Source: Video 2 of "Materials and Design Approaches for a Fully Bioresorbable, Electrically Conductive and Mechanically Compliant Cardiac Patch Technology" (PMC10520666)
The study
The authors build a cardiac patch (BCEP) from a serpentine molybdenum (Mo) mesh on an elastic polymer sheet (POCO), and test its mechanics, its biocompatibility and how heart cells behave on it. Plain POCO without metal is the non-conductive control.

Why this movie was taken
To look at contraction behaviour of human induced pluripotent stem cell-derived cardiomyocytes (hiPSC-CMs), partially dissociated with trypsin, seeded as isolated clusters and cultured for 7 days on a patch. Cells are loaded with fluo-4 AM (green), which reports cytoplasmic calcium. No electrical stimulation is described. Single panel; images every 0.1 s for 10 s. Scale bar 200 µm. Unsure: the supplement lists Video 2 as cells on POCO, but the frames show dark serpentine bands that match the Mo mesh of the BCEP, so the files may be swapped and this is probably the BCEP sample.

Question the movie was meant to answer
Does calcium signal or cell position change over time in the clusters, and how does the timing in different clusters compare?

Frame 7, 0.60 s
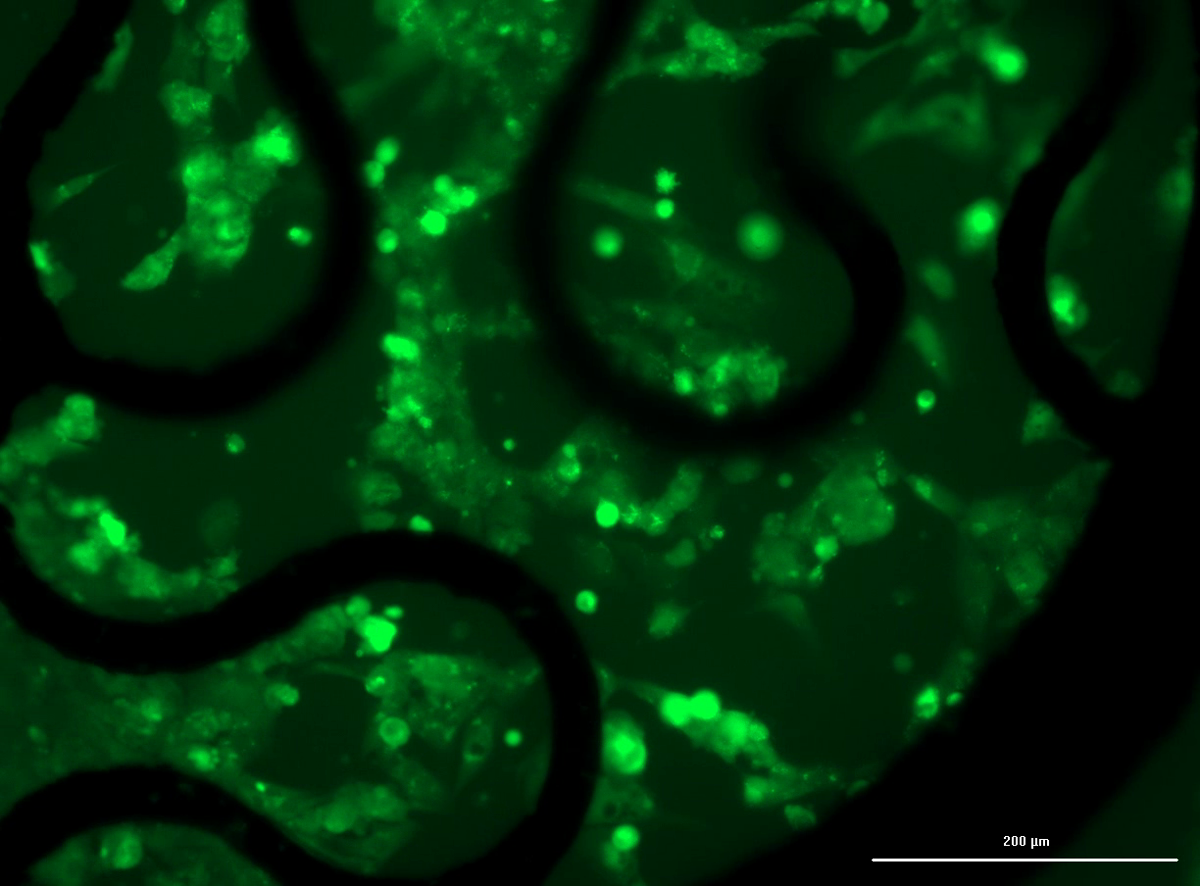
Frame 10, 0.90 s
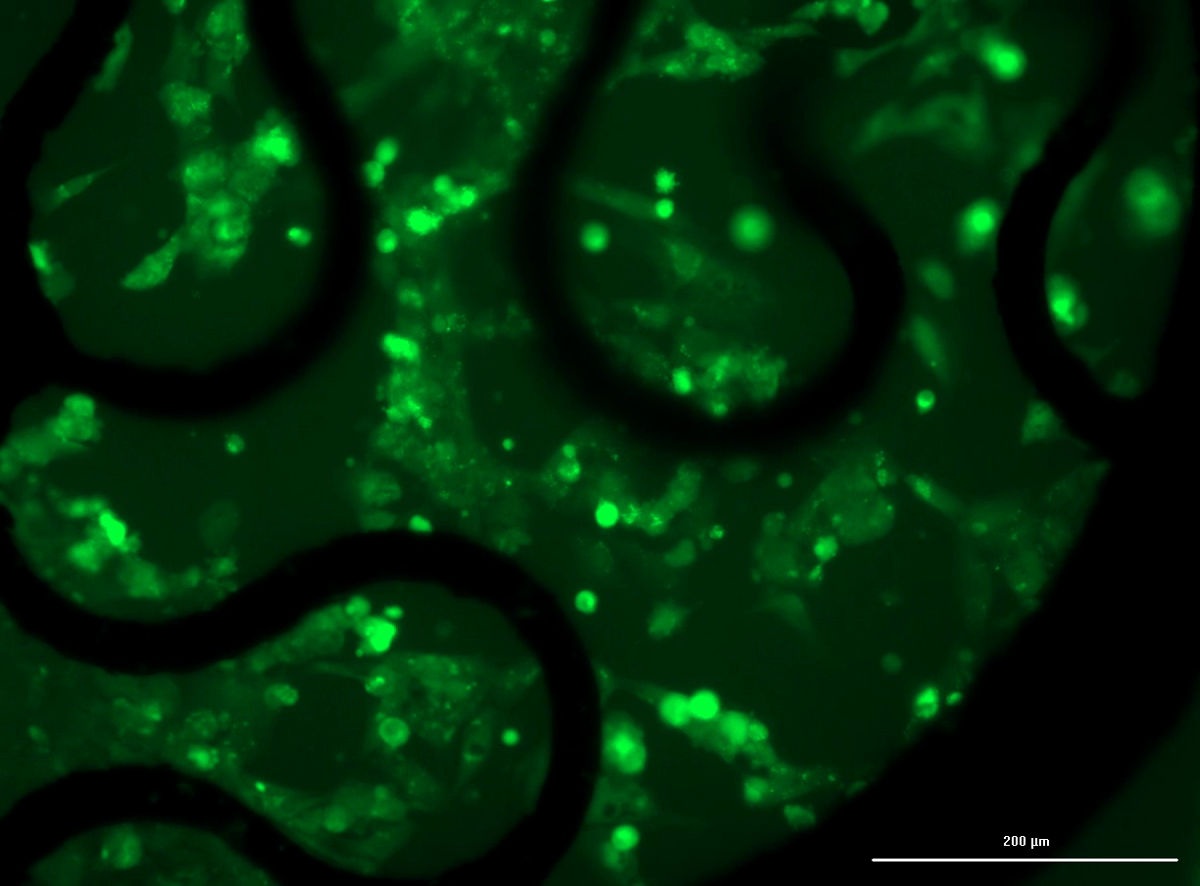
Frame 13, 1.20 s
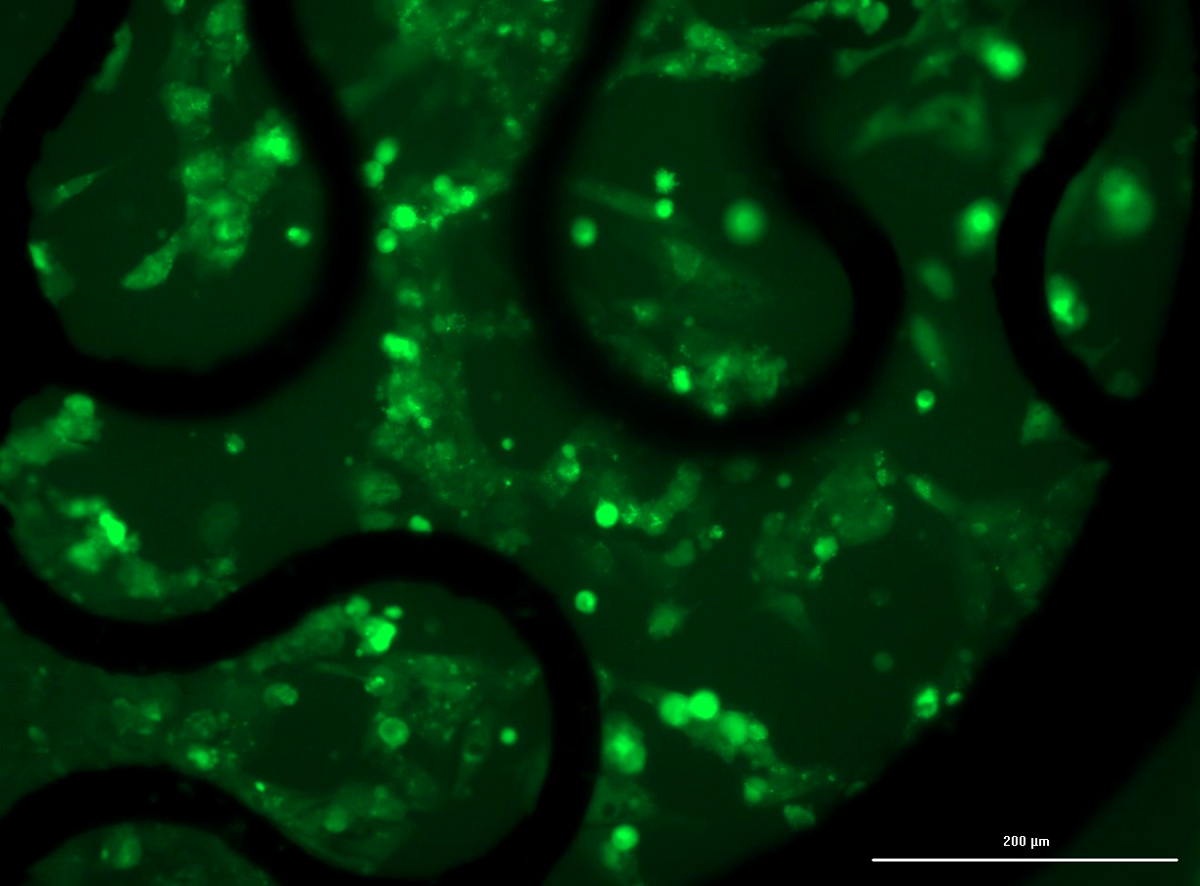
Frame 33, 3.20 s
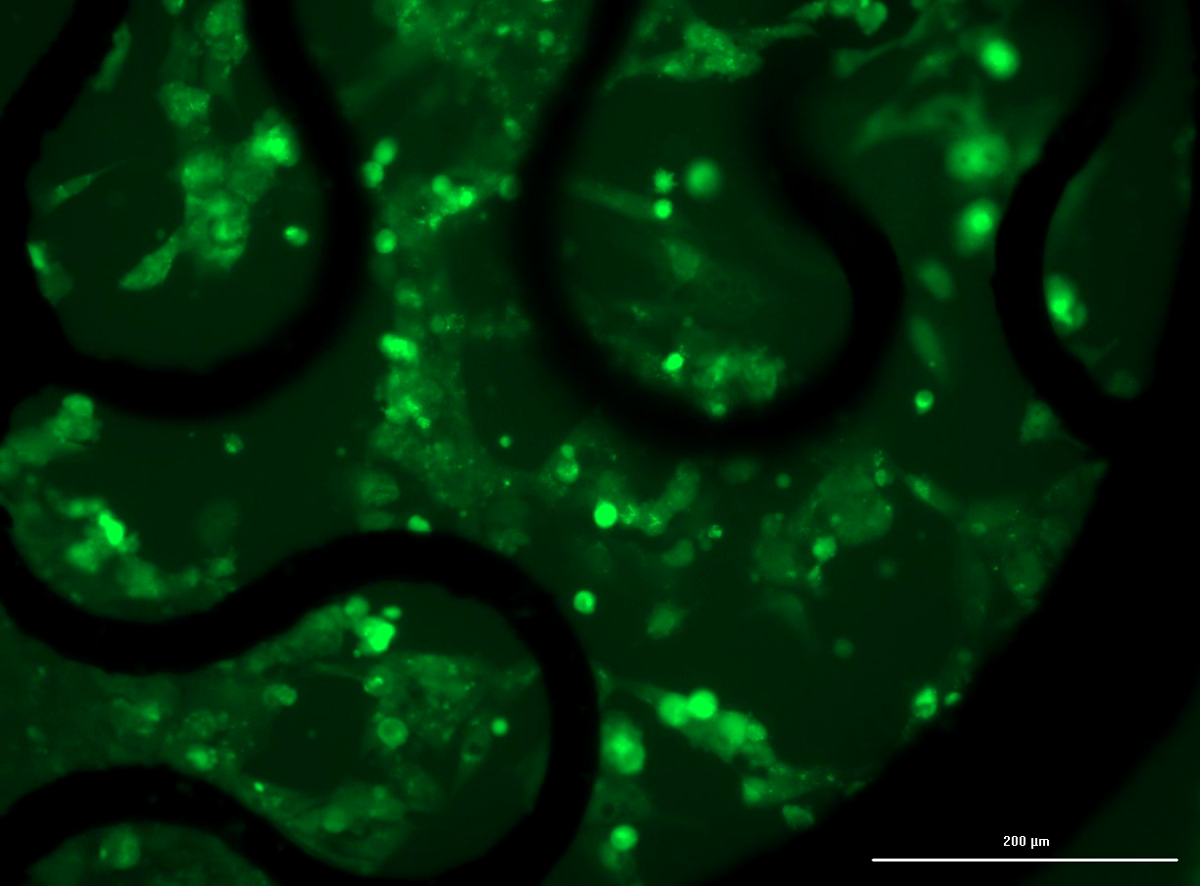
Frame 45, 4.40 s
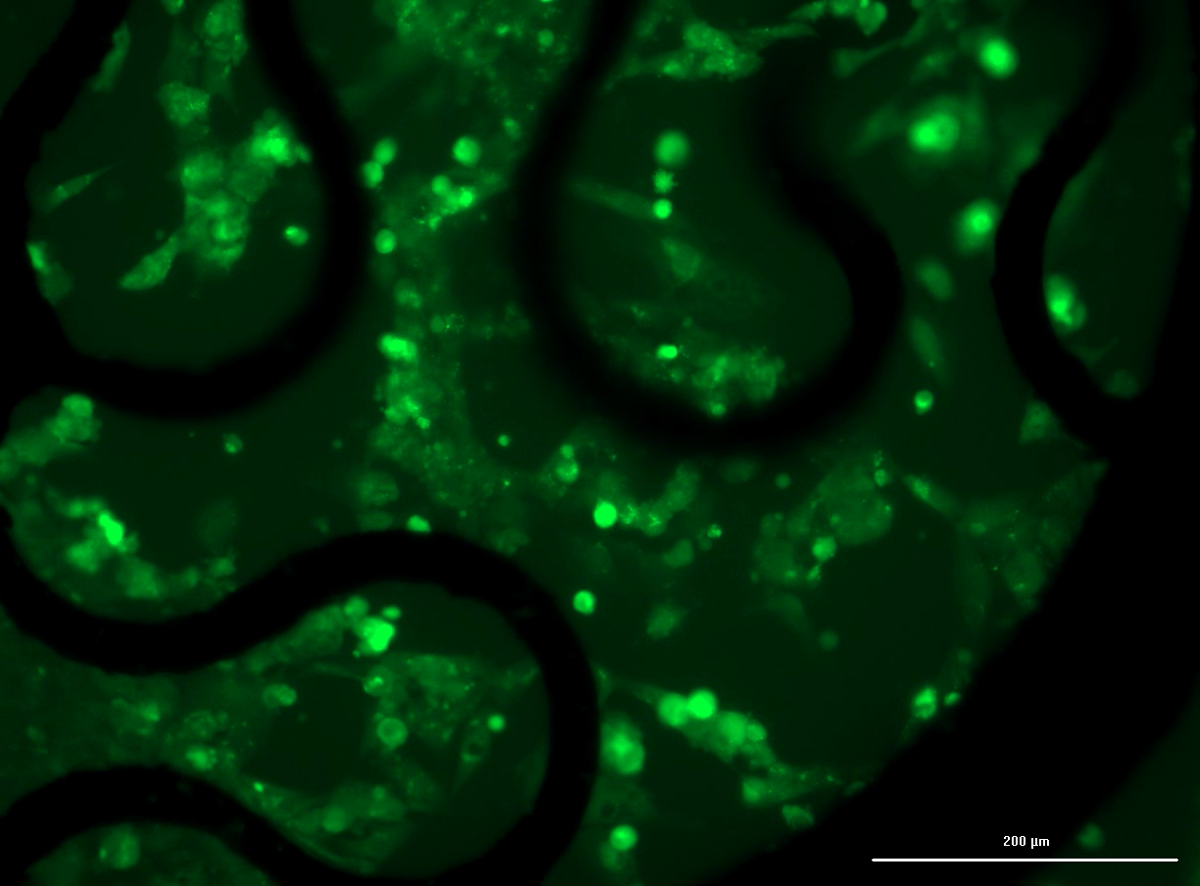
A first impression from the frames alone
Fixed activation order with an apparently very slow impulse across the network. Seen: the upper-left aggregate trails in every beat where the upstroke is sampled, by an estimated 20-75 ms. Over roughly 450 µm this would mean an apparent speed of about 0.6-2.3 cm/s, below the 3.5-12 cm/s cited in the notes for stem-cell-derived sheets. Inference: winding routes, weak junctions, or non-myocytes acting as passive links could slow it. The same delay argues against ideal instantaneous conduction between these clusters through the metal, although poor cell-metal coupling is not excluded. Independent clocks are unlikely because the one early beat was shared too.

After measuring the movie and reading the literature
Heart-cell clusters fire in a fixed order
In one film of heart-cell clusters on a metal-mesh patch, described by its authors as synchronous, an upper-left group rose after a group about 0.46 mm away in nine of nine beats, by roughly 15-60 thousandths of a second, but the film cannot show whether cells or metal carry the signal.

What cannot be settled comes first. There is no voltage recording, pacing or cell-type staining, and only one field per condition, so the cause of the lag is untested. One test went against the obvious story: if the metal ribbons are barriers, path length through the visible gaps predicts firing delay worse than straight distance. The signal seems to pass the ribbons, through cells hidden on the opaque metal, through the metal, or from outside the frame.

The observation itself holds. The rounded cluster near the solid edge rises before the upper-left aggregate in nine of nine beats, clearly in seven and weakly in two. Across thirteen regions and five well-sampled beats the order is nearly identical, with a concordance of 0.95. The early beat is shared.

The size is less certain. A fit with free rise times gives 32-33 ms at half-rise and 46-62 ms at onset; forcing a common rise time gives 14-32 ms. Straight-line speed is therefore roughly 0.7 to 3 cm/s, an apparent figure. Published human stem-cell sheets run 3.5-12 cm/s, and chains with two fibroblast links 1.6 cm/s. 'Very slow' is too strong, and the reader's winding route is not supported in this frame.

Row-by-row camera readout could imitate such a map, and row explains 57-60% of the variance. It fails because same-row clusters differ, and because synchronous clusters in the other movie show almost no row effect. Movement is negligible in the beat checked.

I favour slow, uneven spread through connected cells from one source, at about even odds. Help from the metal remains possible. Against it, delay is unrelated to distance from metal, and the aggregate, ringed on three sides by metal, fires near last. Those facts argue against one instantaneous trigger and not against weak coupling.

The plain-polymer movie also has an order: its lower-right cluster leads region 6 in eight of nine beats, with one tie. Six of ten regions follow all nine beats without metal. ROI 2 follows six of nine, 0.25-0.44 s after the leader, its lag lengthening once before a skip (differences mine). That suggests partial block, though a looser rhythm is not excluded.

The paper plots both clusters in Fig. 5i and frequency in Fig. S9, but the passages and figures I read give no order or delay. This is a modest new case of known slow conduction.

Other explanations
1. The metal carries or helps the signal across ribbons (about 20%). For: the impulse reaches regions across ribbons without the extra delay a barrier would give; the authors' inference of metal coupling. Against: delay is unrelated to distance from metal (rho 0.06, p 0.25; after removing the plane -0.02, p 0.64); the aggregate, ringed on three sides by metal, is near last; ordered spread occurs without metal. Instantaneous triggering everywhere is disfavoured; local or weak coupling is not excluded.

2. An out-of-frame source activating regions by separate routes (about 15%). For: lower and right regions are early, and distance from the low cluster predicts delay better than from the rounded one (rho 0.64 v 0.41). Against: nothing decisive.

3. Mainly calcium kinetics, near-simultaneous activation (about 10%). For: fitted rise times differ; cost gaps are modest (0.902 v 1.008; 0.921 v 0.990). Against: the aggregate is at 0.00 when the rounded cluster is at 0.37.

4. Row-by-row readout (about 3%). For: 57-60% of variance by row. Against: same-row differences and the POCO check.

5. Independent clocks or noise (below 2%). Against: 9 of 9 and W 0.95.

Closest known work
Nearest: PMC3123623 (opened). Cardiomyocytes joined by one fibroblast lag 0.67-6.0 ms, and by two 11 ms (0.016 m/s). Same: ordered lag across weak links, similar speed. Differs: designed chains, electrodes, identified link cells; link cells are unknown here.

PMC5339708 (opened): human stem-cell-derived sheets at 35-120 mm/s. Same: immature human heart cells with a spontaneous pacemaker. Differs: continuous sheet, electrode array.

PMC4585316 (opened): pure mouse stem-cell-derived strands at 5.5 ± 1.5 cm/s with heterogeneous conduction. Differs: paced, patterned, no metal.

Left as new: only that a field presented as synchronised by a metal patch has a fixed, measurable firing order, and that its control also has one. PMC8178324, PMC10920281, PMC5081362 and PMC9944832 were seen in search results, not opened.

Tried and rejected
- Winding visible route: tested, came out against. My earlier by-eye 850 µm path and its speed are withdrawn; no in-frame path from the rounded cluster to the aggregate exists when metal is a barrier.
- Metal-distance effect: none found; insensitive if the whole mesh acts as one conductor.
- Row-by-row readout: rejected. Motion: too small. Repeated frames: none.
- Floating cells and a drifting out-of-focus glow before the frame-66 beat affect small regions; poorly fitting tiles were excluded and medians used.
- First jackknife did not converge and gave unstable lags (aggregate half-rise -2 to +32 ms); replaced by a check. A check gave no output; a check failed.
- POCO half-rise values at beat 84 and at skipped beats have tiny or negative amplitude and are not used.

